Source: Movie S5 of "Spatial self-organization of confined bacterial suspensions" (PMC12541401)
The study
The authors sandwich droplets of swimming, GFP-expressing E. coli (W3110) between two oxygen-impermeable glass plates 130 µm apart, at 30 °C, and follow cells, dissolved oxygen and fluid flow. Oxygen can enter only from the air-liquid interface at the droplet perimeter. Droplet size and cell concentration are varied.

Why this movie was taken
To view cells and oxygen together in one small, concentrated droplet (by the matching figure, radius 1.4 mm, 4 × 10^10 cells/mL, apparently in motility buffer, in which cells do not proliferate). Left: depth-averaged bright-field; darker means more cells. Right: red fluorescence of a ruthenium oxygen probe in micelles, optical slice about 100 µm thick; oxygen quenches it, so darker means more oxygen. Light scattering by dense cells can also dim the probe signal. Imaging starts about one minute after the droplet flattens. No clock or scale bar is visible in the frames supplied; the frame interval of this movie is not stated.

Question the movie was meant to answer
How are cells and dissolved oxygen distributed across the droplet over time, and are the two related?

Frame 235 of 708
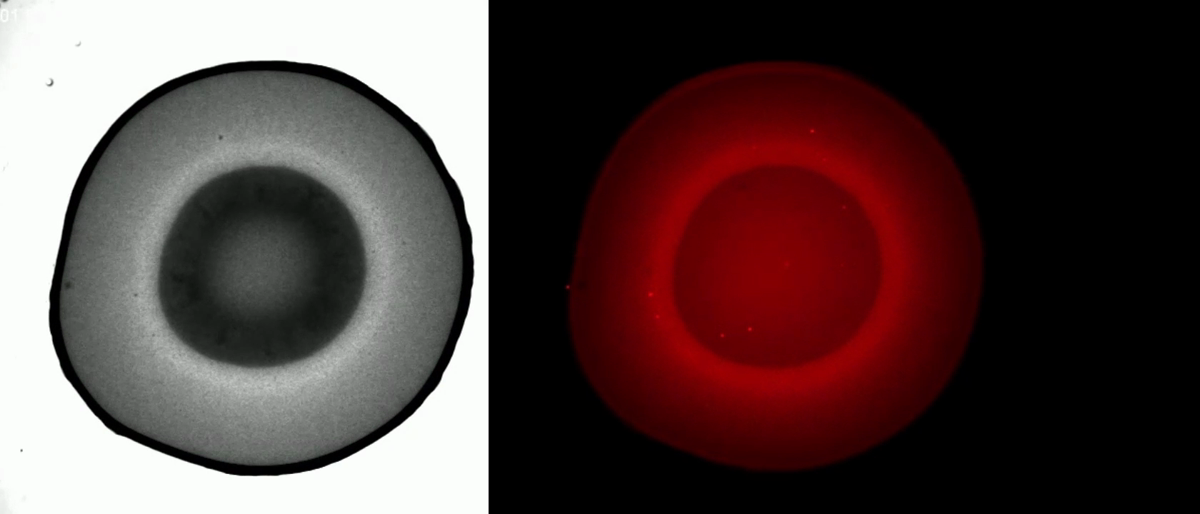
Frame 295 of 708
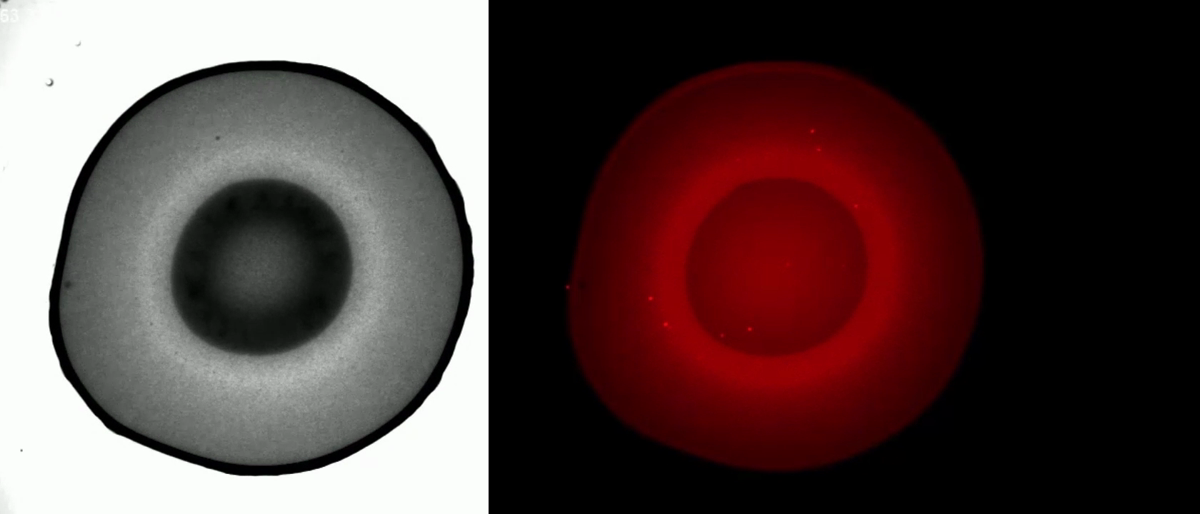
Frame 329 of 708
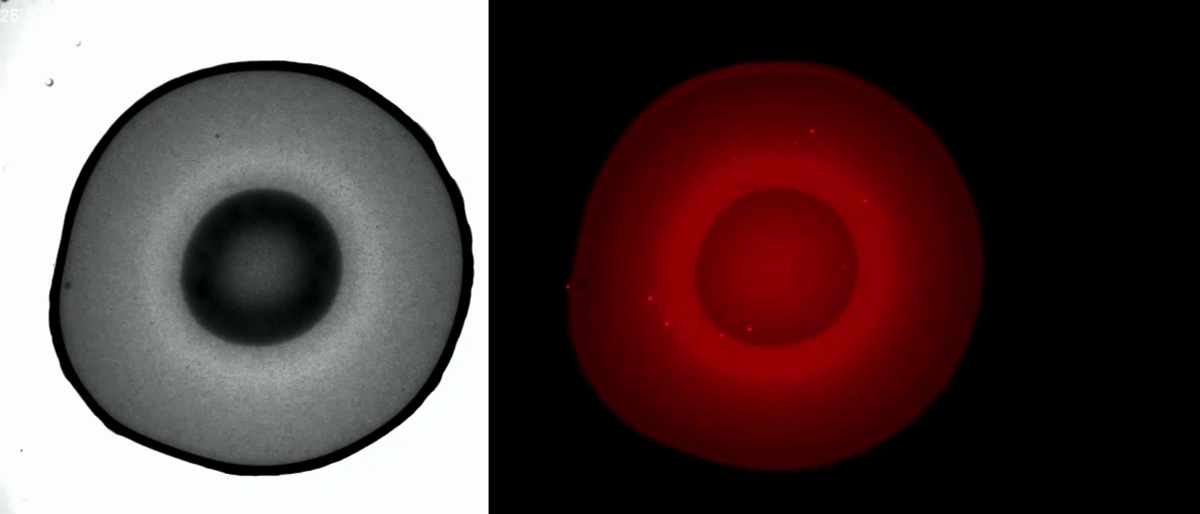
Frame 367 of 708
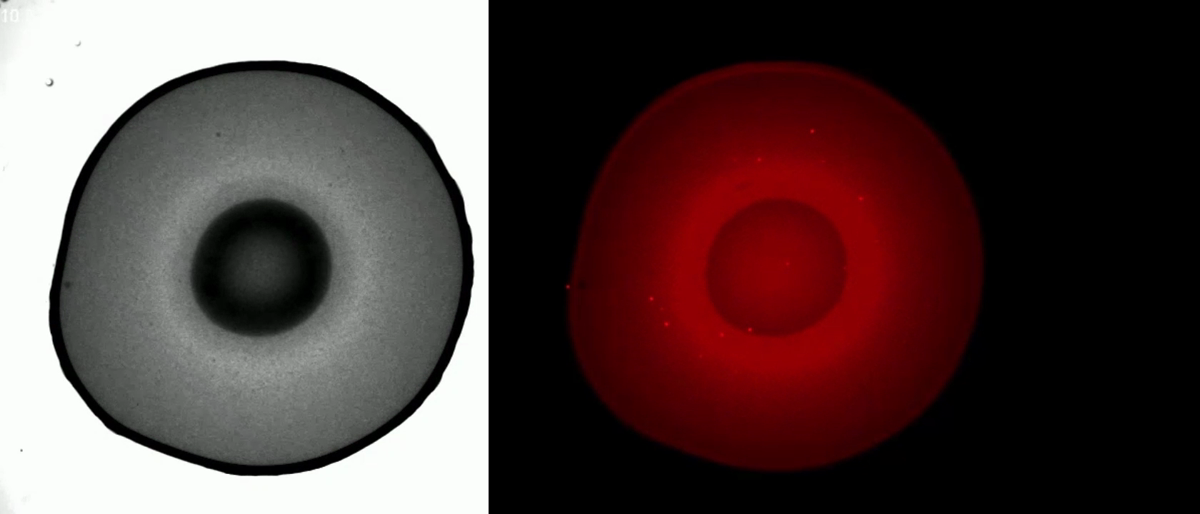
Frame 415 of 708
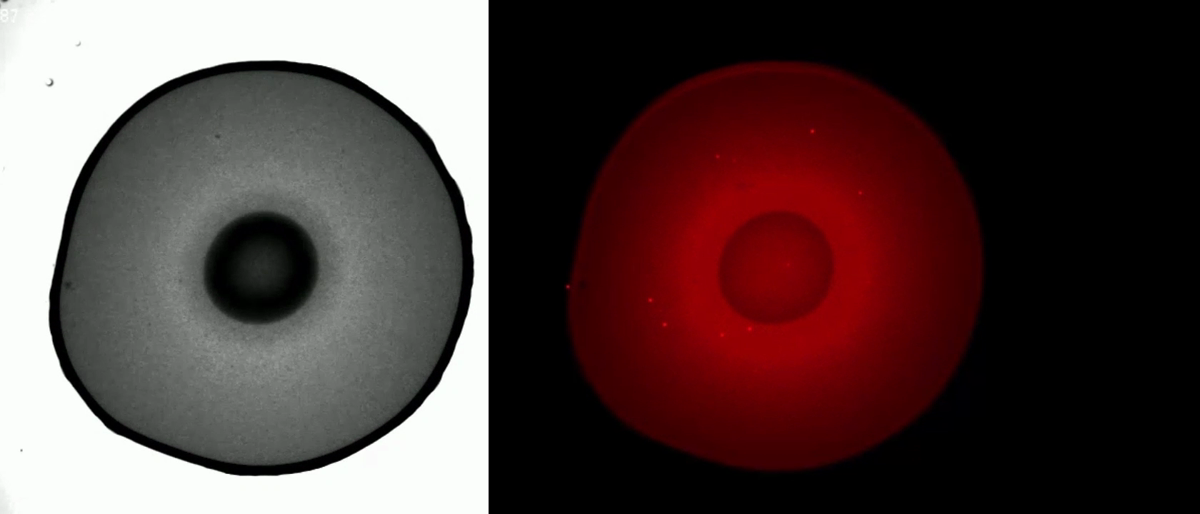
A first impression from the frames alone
The dense core dissolves into fluid that still reads as oxygen-poor. Frames: the core shrinks to nothing while the probe stays brightest around it, and no quenched front reaches its edge. A probe-bright, cell-poor band is left behind, so low probe-reported oxygen is compatible with both dense and sparse cells. Inference: either motility switches at oxygen levels below the probe's range, or immobile cells are detached mechanically by neighbouring swimmers, or the cells adapt. The position of the edge is then set by something this probe cannot see.

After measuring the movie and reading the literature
Bacterial core dissolves where oxygen is still unmeasurable
In one droplet, as the clump of motionless bacteria dissolves, the fluid just outside it still looks oxygen-free to the dye, which is what the authors' own model predicts because it sets the level at which cells stop swimming hundreds of times below what the dye can show.

The tests that would settle the cause, a trace-oxygen sensor and single-cell tracking at a retreating edge, cannot be run on these files. What follows separates what is seen from what is inferred, and it concerns one droplet.

A crowded droplet of E. coli uses oxygen faster than it enters from the rim. Cells in the middle stop swimming and settle into a dense core, which then shrinks and disappears. The first reader noticed that the dissolving core is surrounded by fluid where the oxygen dye is brightest, so oxygen reads lowest.

That is correct. The core edge retreats from 103 to 12 px between frames 235 and 565, with the dye maximum outside it. A belt within 2% of the peak is present in 24 of 24 sectors at 8 of 8 frames; it widens from 75 µm at frame 121 to about 220 µm by frame 433. By the published calibration 2% is about 1 µM, assuming kPa and zero oxygen at the maximum. After the core is gone the centre dims from 145 to 126 at nearly constant bright-field, so measurable oxygen arrives there afterwards.

Several results limit this. A measurable gradient does follow the core inward. The belt's innermost part is masked by scattering. Zero oxygen is uncertain by about 15%, since the belt is brighter than the core centre. Late on, the belt is no longer clearly cell-poor. Fig. 2A at 60 min reports about 0.13 of saturation at the core edge, which disagrees with a trace level.

The likeliest cause is ordinary: E. coli needs only traces of oxygen to swim. The paper's model puts the threshold at 1-5 nM, 200-900 times below what the dye resolves here. Movie S12 shows a core ending near that line inside a low-oxygen belt that widens in 4 of 4 frames read, though it is wider than the real one. In Movie S3 the change from immobile to swimming cells occurs within about 50 µm. The text says oxygen reaches zero at the core periphery and that cells there regain motility.

So 'something this probe cannot see' sets the edge by construction in the source model; in the droplet it is plausible but untested. Mechanical erosion, known for paralysed Serratia, is not excluded, although edges in S2 and S3 withstand nearby swimmers. S4 is the same droplet, so nothing repeats it. What remains is a modest caution: this dye map cannot confirm the threshold that places the edge.

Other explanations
1. Mechanical erosion of immobile cells by swimmers (about 15% as main cause, plausible contributor). For: shown for UV-paralysed Serratia (PMC6299137); the paper uses 'eroded' and reports swirls invading the core in viscoelastic fluid. Against: S3's edge shifts by at most 1 half-resolution pixel over 51 s beside swimmers, S2's core does not disappear, and early on the edge gains cells (SI Fig. S2). Those are other droplets and a short clip, so it is not excluded here.
2. Cell adaptation (fermentation, cytochrome bd, falling uptake): about 5%. Nothing here tests it. Nonmetabolised buffer argues against fermentation; Fig. S1's steady speed in dilute suspension does not test uptake.
3. Optical artefact or wrong normalisation hiding a real micromolar gradient at the edge: about 10%. Scattering does cause the core's dimming (paper's legend), zero level is uncertain by about 15%, and Fig. 2A at 60 min disagrees. Against: bright-field changes only about 5% or less across the late belt, bounding compensation at about 1-2% for log-log slopes of 0.04-0.3, and oxygen is visible later at matching bright-field. That slope itself is poorly determined (r = 0.38). Bleaching is unlikely: the belt brightens, and Fig. S5 reports minimal bleaching.

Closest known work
PMC12541401 (source, opened) is nearest: its model and Movie S12 already contain an edge at a nanomolar threshold inside a wide low-oxygen belt. Left as new: only the measured width (75 to about 220 µm, 1 droplet).
PMC6299137 (opened): active-passive interface erodes mechanically in a Serratia swarm, passive cells made by UV; no oxygen control in the passages read.
PMC11962504 (opened): dense B. subtilis turns immotile in hypoxia and is expelled; cites the E. coli hypoxic motility transition; no retreating core with oxygen map in the passages read.
Douarche et al. 2009 is the source of the probe calibration and is cited for the threshold; not opened, so a lead only. Searches found nothing closer.

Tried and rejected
A first red-panel centre was wrong and was replaced by a ring search agreeing in four frames. A scattering correction from core pixels gave a weak, non-unique relation (r = 0.38), so it was used only as a bound. Automatic reading of S12's oxygen curve was contaminated; hand-read rows from a check were used. S4 was rejected as a replicate: same droplet. Clipping was checked and excluded in five frames. My first statement that the threshold lies 1000 times below the probe was narrowed to 200-900 times, because Table S2 and Movie S12 differ.

